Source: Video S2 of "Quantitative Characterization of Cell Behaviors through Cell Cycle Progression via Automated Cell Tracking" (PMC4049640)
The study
The authors build an automated live-cell tracking system (segmentation, frame-to-frame cell association, offline editing, lineage construction) and use it to compare cell geometry and motion through the cell cycle in three human breast cell lines: MCF-10A (non-transformed), MCF-7 (non-invasive cancer) and MDA-MB-231 (highly metastatic cancer).

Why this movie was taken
It shows the program's output on untreated MCF-10A cells in 2D culture before manual offline correction; companion movies show the raw and the corrected versions. Single panel, negative phase contrast, 10X lens, no fluorescent label; cells appear brighter than background. Red outlines are the detected cell contours and the numbers are cell labels. Coloured lines are cell trajectories; in the paper's figure trajectory colour indicates generation, but no colour key is given for this movie. Images were taken every 2 min; the printed clock (h:min:s) runs from 00:02:00 to 39:54:00, so movie frames are about 8 min apart. No scale bar.

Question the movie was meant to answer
How well does the uncorrected program outline and follow individual cells and their divisions over time, and how do the cells move?

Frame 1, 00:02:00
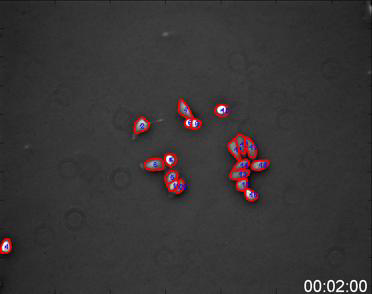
MCF-10A cells are non-transformed human breast epithelial cells that crawl by pushing out actin-driven protrusions, gripping the substrate through integrins and pulling up the rear. They also bind neighbours through cadherin junctions, so in culture they typically gather into islands while growth factors keep them cycling. For division, such a cell normally loosens its adhesions, stiffens its cortex and rounds up, then splits into two daughters that respread. The experiment follows this cycle of spreading, migration and division over about 40 hours without treatment, testing whether uncorrected software can keep each cell's identity, especially where cells touch or divide.

The culture is now sparse: about 19 outlined cells sit on mostly empty substrate, some alone and others in small groups, the largest a chain of eight in contact. Most are spread and elongated, some tapering to a point, which suggests attached, polarised interphase cells. A few are compact and very bright, as expected for thicker, rounded cells in negative phase contrast. Two small bright cells pressed together beneath an elongated one are probably sisters just out of cytokinesis; the single round cells could be in mitosis or only weakly attached. One frame cannot settle this, nor show movement; respreading or splitting would.

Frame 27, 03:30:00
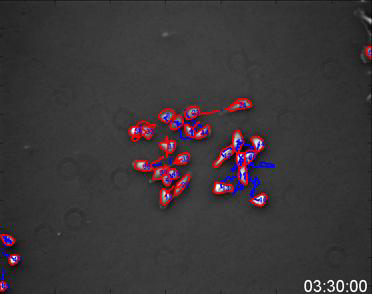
The culture is both dividing and crawling, and respreading settles the earlier question: several compact bright cells were mitotic. The isolated round cell was already two 8 minutes later, and the bright cell in the left group was two by 00:26. The isolated cell's daughters moved apart on a thin process that stretched and was gone by about 01:40, probably a cytokinetic bridge, though an adhesive tail could look similar; the line that joins them afterwards is only their track. The spread cell beside the upper group rounded by 00:26 and split by 00:42, a left-group cell split at about 01:14, an upper cell by 02:34, and a cell within the left group by 03:22. The suspected sisters respread. Outlined cells rose to about 29, partly by entry at the field edges.

The island of eight gained no cells but rearranged constantly, opening into a loose ring and closing again while one cell strayed out and returned. Such neighbour exchange implies weak, reversible cadherin contacts overcome by protrusion and traction. Division clustering in the left and upper groups may reflect shared recent ancestry.

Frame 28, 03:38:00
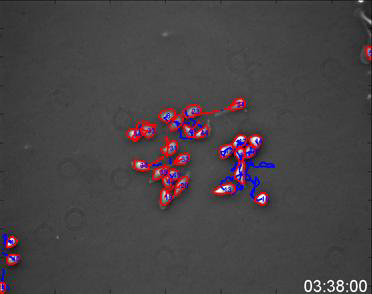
Cells in the right-hand island have shortened and packed together, without yet dividing. Its top cell changed from a long spindle to a compact oval in 8 minutes, and its left neighbour pulled in its trailing point, so five cells now sit packed together. Two causes fit such fast shortening: myosin-driven tension detaching weakly gripped ends, or the first step of mitotic rounding, in which a cell gives up its adhesions and stiffens its cortex. The top cell, which lost its whole spindle shape, is the better candidate for mitosis; its neighbour, still angular, looks more like simple retraction. A split or a respread would decide. The cell below them stays elongated, and another at the island's lower left now tapers outward, so each cell extends and retracts on its own timing.

The far sister of the separated pair has drawn in its outer end and holds a long process pointing back toward the other. That process stops short of her, so it is a tail or a new front, not a bridge. The left group shows only small shape changes and no clear new division.

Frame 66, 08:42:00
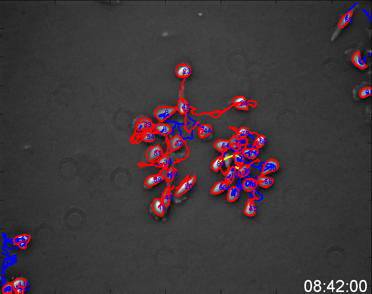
The right-hand island has gone through its own wave of division: its eight cells rounded and split one after another between about 04:02 and 05:46, making about sixteen. Round, bright cells became paired bodies first at the top, left and lower side, then on the right and at the top again, and the daughters wedged in among their neighbours, so the island became denser. The left and upper groups, which divided earlier, stayed near sixteen cells, as expected if they are in G1 or S phase. Cells within each group thus seem partly synchronous, all eight island cells dividing within two hours, probably through shared ancestry.

The daughters remain motile. One of the widely separated sisters crawled back to the upper cells by about 04:10, then left again, while another upper cell, probably her sister, elongated outward, broke away by 06:58 and stalled as a compact cell.

A third track colour appears in the crowded island by about 06:50. If it marks another generation, it is a false division call: those cells had divided only one to three hours earlier and no second round is visible there.

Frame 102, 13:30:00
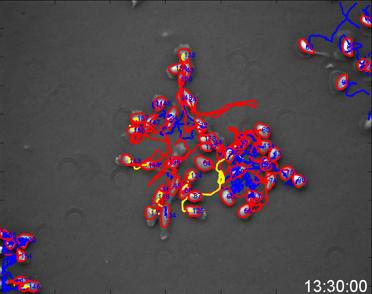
The left and upper groups are dividing again, while the right-hand island gained few cells. Two cells at the bottom of the left group, which had not yet divided in this recording, rounded by about 09:50 and were two pairs by 10:02. The topmost cell and the cell two below it rounded together and split by 11:54, with a left-edge cell; an upper cell followed by 12:10 and another on the left edge by 12:42. These groups grew from about sixteen cells to over twenty. The topmost and left-edge cells descend from the divisions at 00:10-00:42, so their cycle took about 11.5 to 12 hours, probably short for MCF-10A and a sign of strong growth-factor drive. Third-colour tracks follow these splits, so that colour can mark a third generation, but the two bottom pairs also carry it, one generation too many; the call inside the right island remains false.

Motility is closing the gap between groups. The strayed sister crawled back and rejoined the upper cells, while island cells opened into a ring, fanned outward and some crossed leftward. Cell 81's track ends where cell 60 sat 48 minutes earlier, so they followed one another or swapped labels. Edge cells extend thin, flat lamellae over free substrate, probably actin-driven; the contours miss these and one flattened cell entirely.

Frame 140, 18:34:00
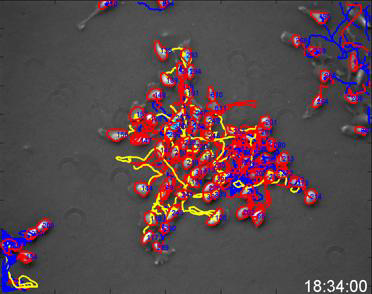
The separate groups have fused into one colony, as division adds cells and crawling carries them into the gaps. Its cells rise from about 40 to about 60, and the open space at its centre, still clear at 15:14, is largely occupied by 18:34. The right-hand island has entered its second round: two of its cells were pairs by 14:18, three more by 15:30, and others followed, about 10 hours after its first wave. That is close to the interval in the left and upper groups, so the groups keep their own phase. Cells in the former gap also rounded and split, so it fills by division as well as by crawling.

Edge cells explore but rarely leave: cell 125 crawled outward until about 16:02, doubled back, then headed out again, while a left-edge cell returned inward. Cadherin contacts probably help hold them. An incoming cell at the top edge extended a long process in its direction of travel, so this is probably a leading protrusion, not a tail.

A fourth track colour appeared briefly in the lower-left group, then vanished; a few more inside the crowded colony are probably false division calls or label swaps. Several pale, elongated cells at upper right remain unoutlined.

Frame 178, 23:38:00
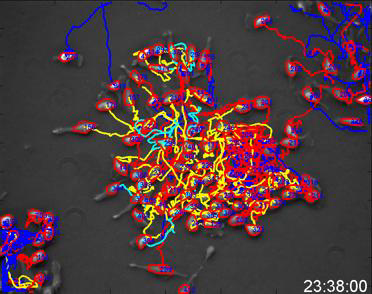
The colony is spreading and has begun a third round of division, concentrated on its left side. Along the lower-left and bottom edge four cells rounded and split in turn, at about 21:14, 21:46, 22:10 and 22:42, and two more did so near the top by 22:26, one of them a spiky cell at the upper-left margin that was round at 22:10 and whose daughters had separated by 23:38. Fourth-colour tracks begin beside the lower-left splits, so some fourth-generation calls are probably real, although earlier ones inside the colony remain unverifiable.

Edge cells meanwhile crawl into free substrate. Along the upper-left margin they move apart with processes pointing outward, probably because contact suppresses protrusion on the crowded side. One cell leaves altogether: the lowest cell advanced behind a fan-shaped lamella, detached by about 21:06, then stalled with a process at each end, suggesting opposed fronts.

The incoming top cell travelled the way its process pointed, confirming a leading protrusion, then lost it, rounded by 22:34 and was two by 22:50, still beside each other at the end. A second newcomer reached the colony. Cells from the upper-right group also approach its right edge.

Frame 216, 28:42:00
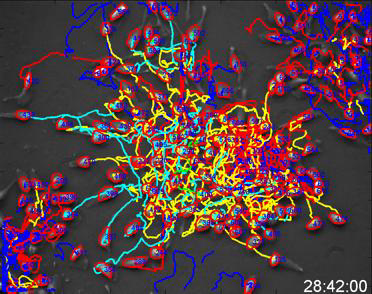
The cells shed their polarity to divide and rebuild it afterwards, and the round of division has now spread through the colony: bright round or paired cells appear at its edges, in its crowded interior and in the upper-right group. The spindle cell at the left margin lost its long process and was round by 24:10, then two cells by 24:42; one daughter later crawled far outward behind a new process. Mitotic rounding probably dismantles the adhesions, so each daughter must re-form a front.

The upper-left newcomer's daughters left in opposite directions, one joining the colony. Other left-edge cells advanced the way their processes pointed; one stopped on reaching the lower-left group near 26:10-26:58, which fits contact inhibition, while another stalled on free substrate, so contact is not the only brake. The doubly tipped cell below the colony moved little, as opposed fronts would predict.

Outlined cells increase in the lower-left and upper-right groups through division and probably entry. A fifth track colour at the crowded centre would imply four divisions in about 24 hours, too many for a cycle of 10 to 12 hours, so it probably reflects false calls.

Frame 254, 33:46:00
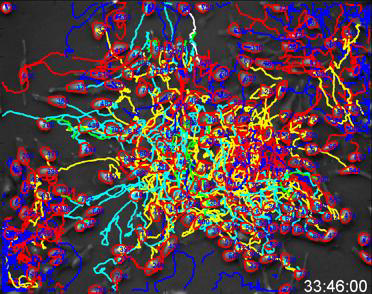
The colony is still growing and now touches the lower-left group, where contact stops or turns the arriving cells. The left-edge cell with a leading process reached the group by 30:26, stalled, then turned along its outer margin, where a new process pointed by 31:14. This fits contact inhibition of locomotion: the touching front probably collapses and a new one forms elsewhere. By 33:46 its track has been reassigned to a neighbouring cell, but the cell itself still sits at that margin. Other left-edge cells reached the group's near side from about 29:30 and stayed there, and at least one cell rounded and split at that junction, so the gap is closing.

Division again resets polarity. A left-edge cell was rounding at 31:14, two by 31:38, and its daughters separated. The split is real, but their fifth-colour tracks probably number it one generation too high, carrying forward an earlier false call. A sixth colour at the top, after only a brief fifth, is surely too fast for a cell cycle.

Cells from the upper-right group spread leftward and close that gap. The lone far-left cell, with opposed processes, barely moves.

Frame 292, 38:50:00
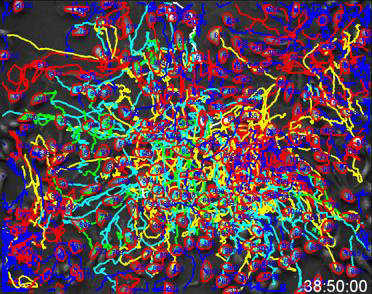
The culture is approaching a continuous sheet, still proliferating: cells have filled most of the gaps between the groups, including along the bottom, and the boundary with the lower-left group is no longer distinct. Bright, round, mitotic-looking cells and fresh pairs appear throughout, even in crowded areas, so contact has not clearly halted cycling.

At the left margin, a cell with an outward process was round by 34:18 and two by 34:34; neighbours did the same by about 34:34 and 35:22, and fifth-colour tracks later spread there. At the lower-right edge, another cell was round by 35:22 and two by 35:46. The program outlined both daughters at first, but by 36:10 it kept only one, under the mother's number and third-colour track. A real division was thus caught and then lost, so generation colours can undercount as well as overcount.

The far-left, doubly tipped cell kept its opposed processes until about 35:06, drew them in, was compact by 35:38 and only then moved, with a new process. It did not divide, so losing both fronts, rather than one winning, seems to have ended the stall. Upper-left substrate remains the emptiest.

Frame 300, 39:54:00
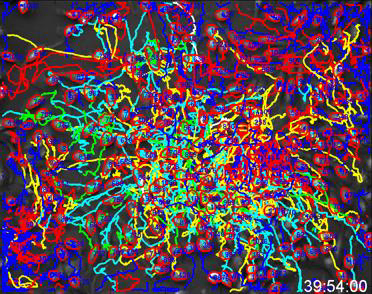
The colony is still proliferating at the end of the recording, while its margin advances cell by cell rather than as a coordinated front. In the upper-right group, a large cell became compact and very bright by 39:14, was two stacked bodies by 39:30, and was two separate outlined cells by 39:54. Here the program caught the split. The speed fits mitotic rounding followed by cytokinesis. Another cell at the top of the upper-left gap split by 39:22, and round bright cells remain among crowded neighbours, so nearly 40 hours of growth has not halted cycling.

At the left margin, neighbours move in opposite directions. Cell 700 became more compact and turned back toward the colony, one cell crawled outward to the field edge and rounded up there by 39:38, probably entering mitosis, and another lengthened as it moved into the open upper-left substrate. Each cell probably sets its own Rac-driven front, with contacts biasing but not dictating direction. That gap is still open, so the sheet is not confluent, and overlapping tracks hide individual lineages at the crowded centre.

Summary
MCF-10A cells crawl by actin-driven protrusion, hold neighbours through reversible contacts, and round up to divide before respreading; these mechanisms are known from other work. Here, about 19 outlined cells at 00:02, alone or in small groups, became a nearly continuous layer of well over 200 cells by 39:54 through division and entry from the field edges. Six cells of the left and upper groups divided by 03:22, all eight of the right-hand island between about 04:02 and 05:46. The second round ran from about 11:40 in the left and upper groups, where two late cells also made their first division at 10:02, and from about 14:10 in the island, so a cycle took roughly 10 to 12 hours. Daughters crawled into the spaces between groups, which fused into one colony of about 60 cells by 18:34. A third round began on the left side near 21:14 and spread through the colony. Margin cells spread individually, often the way their processes pointed, sometimes stalling or turning back. Division repeatedly erased this polarity, and respread daughters built new processes. The lower-left group was in contact by 33:46 and merged by 38:50. Cells were still dividing around 39:30, with open substrate remaining at upper left.

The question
The movie answers this partly. Outlining works well for compact, separate bodies (00:02, 08:42) but misses thin lamellae, long processes and some pale, flat cells (18:34, upper right). Isolated divisions are often followed correctly, as at 39:14–39:54, but the daughters of a split at 35:46 were outlined and then one was lost by 36:10. Generation colours also run ahead: the bottom pairs at 10:02 were first divisions but carry the third colour, daughters at 31:38 carry the fifth where the authors' corrected version gives the fourth, and a sixth at 33:46 is too fast for a cell cycle. Tracks were reassigned or probably swapped, and from 18:34 crowding hides most identities. Movement is clearer: cells crawl individually, exchange neighbours, reverse and stall, with net spread into free substrate.

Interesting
First, groups divided in separate waves, left and upper before right, and kept this order in the second round. Shared ancestry could keep relatives in phase; local density or growth signals could too. I am fairly sure of the first two rounds, less of later ones. Corrected lineages with a FUCCI reporter could compare cycle timing between sisters and unrelated neighbours.

Second, cells lost their processes at mitosis, and daughters often separated, sometimes in opposite directions (22:34–24:42 for the upper-left newcomer). Division may therefore help disperse the colony. I am fairly sure of the reset, unsure of its contribution. Spread could be compared with and without reversible cell-cycle arrest, alongside imaging of F-actin and a Rac activity reporter.

Third, cells with a process at each end stalled; the far-left one moved again only after drawing in both processes around 35:30. Competing fronts may cancel traction until they collapse and a single new one forms, though weak adhesion could also explain the stall. This rests on few cells. Traction-force microscopy, or photoactivating Rac at one end, would test it.

